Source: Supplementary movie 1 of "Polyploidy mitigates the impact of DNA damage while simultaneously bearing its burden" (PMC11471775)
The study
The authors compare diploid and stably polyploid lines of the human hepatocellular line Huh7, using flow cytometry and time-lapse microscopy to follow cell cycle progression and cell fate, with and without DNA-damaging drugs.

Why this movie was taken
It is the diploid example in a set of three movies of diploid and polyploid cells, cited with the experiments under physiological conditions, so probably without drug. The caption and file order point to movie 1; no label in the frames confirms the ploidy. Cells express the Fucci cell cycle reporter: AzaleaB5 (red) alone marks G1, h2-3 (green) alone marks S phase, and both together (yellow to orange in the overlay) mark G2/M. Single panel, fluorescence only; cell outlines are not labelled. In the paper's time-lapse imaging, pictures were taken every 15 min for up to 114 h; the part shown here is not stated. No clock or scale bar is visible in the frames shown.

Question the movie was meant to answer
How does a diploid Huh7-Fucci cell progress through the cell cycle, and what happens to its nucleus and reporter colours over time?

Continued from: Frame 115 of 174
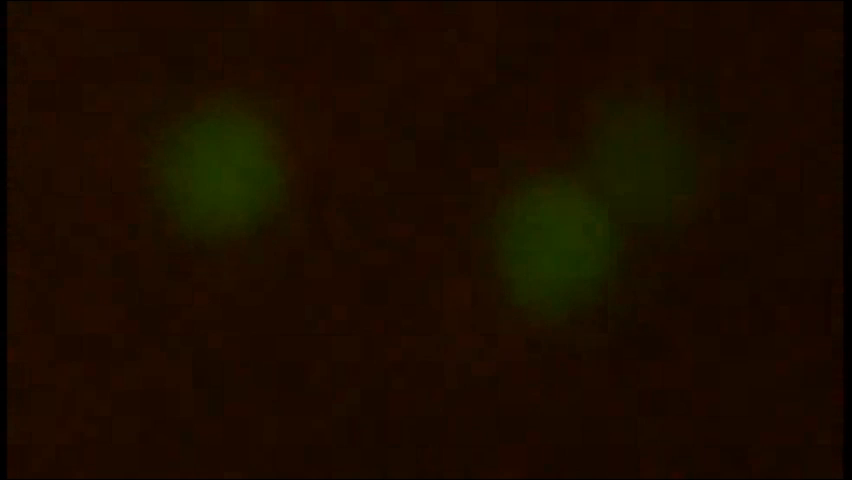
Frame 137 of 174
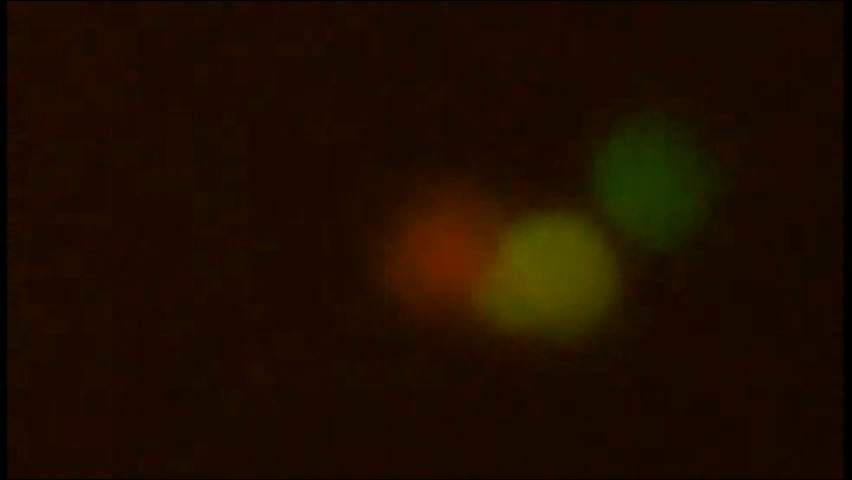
The three nuclei now occupy different cell-cycle stages, and the third cell has passed from S phase through G2 into mitosis. Its nucleus gains AzaleaB5 beside h2-3 from about frame 118, as expected once replication ends and CUL4-Ddb1 stops destroying the Cdt1 fragment. By frame 133 both reporters are spread thinly over a larger area, probably because its envelope has broken down, much as in the first cell. The cell then rounds up against its neighbour, still double-positive at frame 136. At frame 137 most of its h2-3 has gone while AzaleaB5 persists, so APC/C is probably caught destroying the Geminin fragment as the cell leaves metaphase. Only one soft-edged mass is resolved, so two daughters cannot be confirmed; one may be hidden against the adjoining nucleus.

That adjoining nucleus, the earlier presumed sister, acquires AzaleaB5 from about frame 122 and is strongly double-positive by frame 137, so in G2. The later sister gains h2-3 and is still essentially in S phase, with at most a trace of AzaleaB5. Their order has persisted since G1 exit, and this now strongly favours two separate cells over one binucleate cell.

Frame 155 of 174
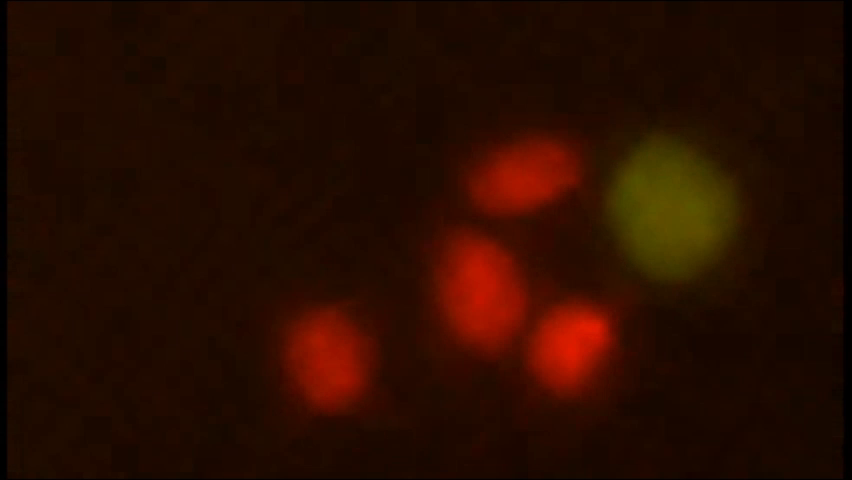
Two of the cells have now completed division, and the lineage reaches a second generation. The third cell's single mass is resolved by frame 139 as two AzaleaB5-only bodies, so it did produce two daughters. They brighten and sharpen as G1 nuclei on opposite sides of another cell, which strongly favours completed cytokinesis.

The cell between them, the earlier presumed sister, builds up AzaleaB5 until frame 146. By frame 148 both reporters fill a large cell body, as expected after envelope breakdown. By frame 152 h2-3 is gone, through APC/C, and two AzaleaB5 cores sit in a cytoplasmic haze; by frame 155 re-import has probably produced two compact G1 nuclei. From the first envelope breakdown to this one took 96 frames, which is 64 new pictures and about 16 h at the paper's 15 min interval.

The later sister gains AzaleaB5 from about frame 139, so it is entering G2. Its lag, five or six frames at G1 exit, is now about sixteen, so its S phase was probably longer, though its dimmer reporter could delay detection.

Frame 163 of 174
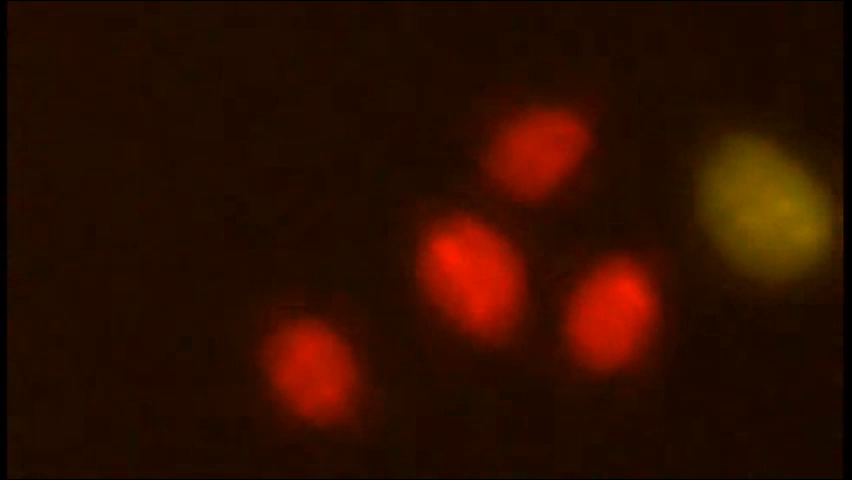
The later sister is advancing through G2 while the four newborn nuclei stay in G1. Its nucleus gains AzaleaB5 steadily, most clearly from frame 158 on, and keeps h2-3. The Cdt1 fragment is therefore probably accumulating after replication, with APC/C still off. The nucleus stays large, single and bounded, so the envelope has probably not broken down. It also shifts away from the others, probably as its cell crawls.

The two central nuclei, most likely the earlier sister's daughters, move apart. Both brighten and the smaller one enlarges, as expected while import and chromatin decondensation rebuild them. The widening gap favours completed cytokinesis, though cell borders remain unseen.

The third cell's daughters also keep AzaleaB5 without h2-3. They have been in G1 for about 26 frames, whereas the first cell's daughters began losing AzaleaB5 some 16 to 22 frames after mitotic exit. G1 length thus seems to vary between these cells, with no sign yet of replication restarting.

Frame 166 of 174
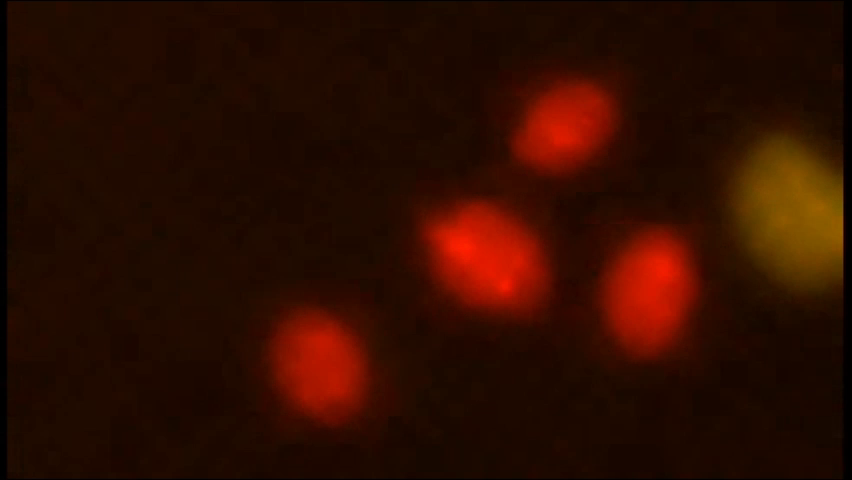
The later sister is still in G2, and no cell has clearly moved to another cell-cycle stage. Its nucleus stays double-positive, with AzaleaB5 making up a growing share of the signal by frame 166. That fits continued accumulation of the Cdt1 fragment after replication. h2-3 remains obvious, so APC/C has not cleared the Geminin fragment, and the visible part of the nucleus is still large and bounded, with no sign of envelope breakdown. The nucleus is now partly outside the field, so its mitosis may be missed.

All four newborn nuclei keep AzaleaB5 without h2-3. The third cell's daughters show no sustained loss after about 29 frames; one even looks slightly brighter, so CUL4-Ddb1 has not visibly begun destroying the Cdt1 fragment there, and their G1 continues to outlast that of the first cell's daughters. The earlier sister's daughters separate a little further, consistent with two crawling cells. Bright patches inside them probably reflect uneven nuclear thickness or reporter distribution, since no cell-cycle change accompanies them.

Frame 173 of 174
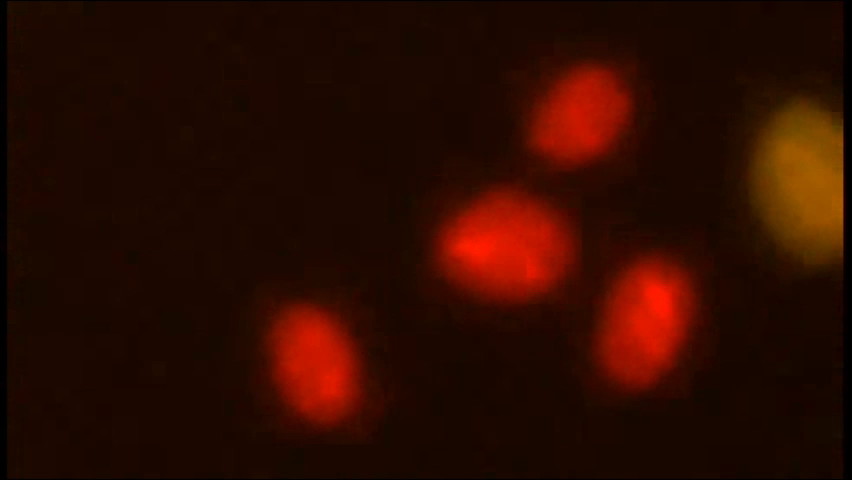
The later sister goes deeper into G2 without dividing. AzaleaB5 makes up still more of its double signal by frame 173, so the Cdt1 fragment is probably still accumulating, while retained h2-3 argues that APC/C remains off. The visible part of its nucleus stays smooth and bounded, with no reporter spreading into the cytoplasm. Its double-positive phase has lasted about 34 frames, already longer than its sister's 26 or so but still short of the first cell's 39, so this need not be an arrest.

All four newborn nuclei remain in G1, some 36 frames after h2-3 loss for the third cell's daughters and 21 for the earlier sister's. The third cell's daughters are slightly brighter than at frame 166 despite small fluctuations, so CUL4-Ddb1 has not begun clearing the Cdt1 fragment there and S-phase entry is not near enough to see. The earlier sister's daughters shift and turn but separate little further, probably as their cells crawl.

Near the movie's end, the first cell and one presumed daughter have each divided in two, with no death or skipped division seen; the other daughter's division is still unseen.

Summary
These Huh7 cells cycle by switching two ubiquitin ligases in turn, and the reporters follow that switching. In this Fucci design, known from other work, CUL4-Ddb1 destroys the AzaleaB5-tagged Cdt1 fragment during replication, while APC/C destroys the h2-3-tagged Geminin fragment from late mitosis through G1 (PMC10958192). The first cell was in S phase at frame 1, began gaining AzaleaB5 at about frame 13, and was strongly double-positive by frame 46. Both reporters spread through the cell by frame 52, probably after envelope breakdown, with their totals hardly changed; h2-3 then vanished between frames 53 and 55, leaving two AzaleaB5-only masses. The daughters lost AzaleaB5 at about frames 71–79 and 77–83, then two nuclei, presumably theirs, gained h2-3 from about frames 91 and 95. One divided at about frames 148–152, 96 frames after its mother; the other was still in G2 at frame 173. A third cell divided at about frames 133–139. Every third frame repeats the one before, so if new pictures are 15 min apart, each frame stands for about 10 min, the mother-to-daughter cycle took about 16 h, and the movie spans about 29 h. No clock in the frames confirms this.

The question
The movie answers this partly. It clearly shows an orderly reporter sequence: h2-3 alone (frame 1), both in one nucleus (frame 46), both dispersed in mitosis (52–53), then AzaleaB5 alone in two nuclei (55–58). A presumed daughter completes the next round, dividing into two G1 nuclei by frame 155. All three divisions seen give two nuclei. Nuclei enlarge as they pass through S phase, and no death, skipped division or stable binucleation is evident. Three points limit the answer: the daughters are invisible between about frames 83 and 91, so lineage is inferred; cell borders are unlabelled, so cytokinesis is inferred; and ploidy and drug-free growth are not shown. The later sister's division is not seen.

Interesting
First, the presumed daughters pass through a dark interval of roughly a dozen frames between losing AzaleaB5 and showing h2-3. Early S phase could therefore be mistaken for reporter-negative cells. With a related reporter in other cells, the Geminin fragment also lags slightly behind loss of the Cdt1 fragment (PMC11564245). The gap is fairly certain, but its length depends on detection sensitivity. PCNA imaging or EdU pulses would locate replication onset.

Second, the sisters' lag grows from five or six frames at AzaleaB5 loss to about sixteen at AzaleaB5 return. Their S phases may differ, perhaps through unequal replication stress or inherited factors. Their double-positive phases differ too: about 26 frames in the earlier sister and at least 34 in the later one, against about 39 in the first cell and 15 in the third. Confidence is moderate, since onset is harder to see in dimmer nuclei. Tracking many sister pairs with PCNA foci would test this.

Third, the third cell's daughters keep AzaleaB5 for some 36 frames after losing h2-3, still with no net loss at the end, whereas the first cell's daughters began losing it after 16–22. G1 may lengthen through crowding, inherited p21 or weaker mitogen signalling. The difference is clear here, but the cause is a guess. A CDK2 activity sensor with p21 imaging at controlled densities could separate these.

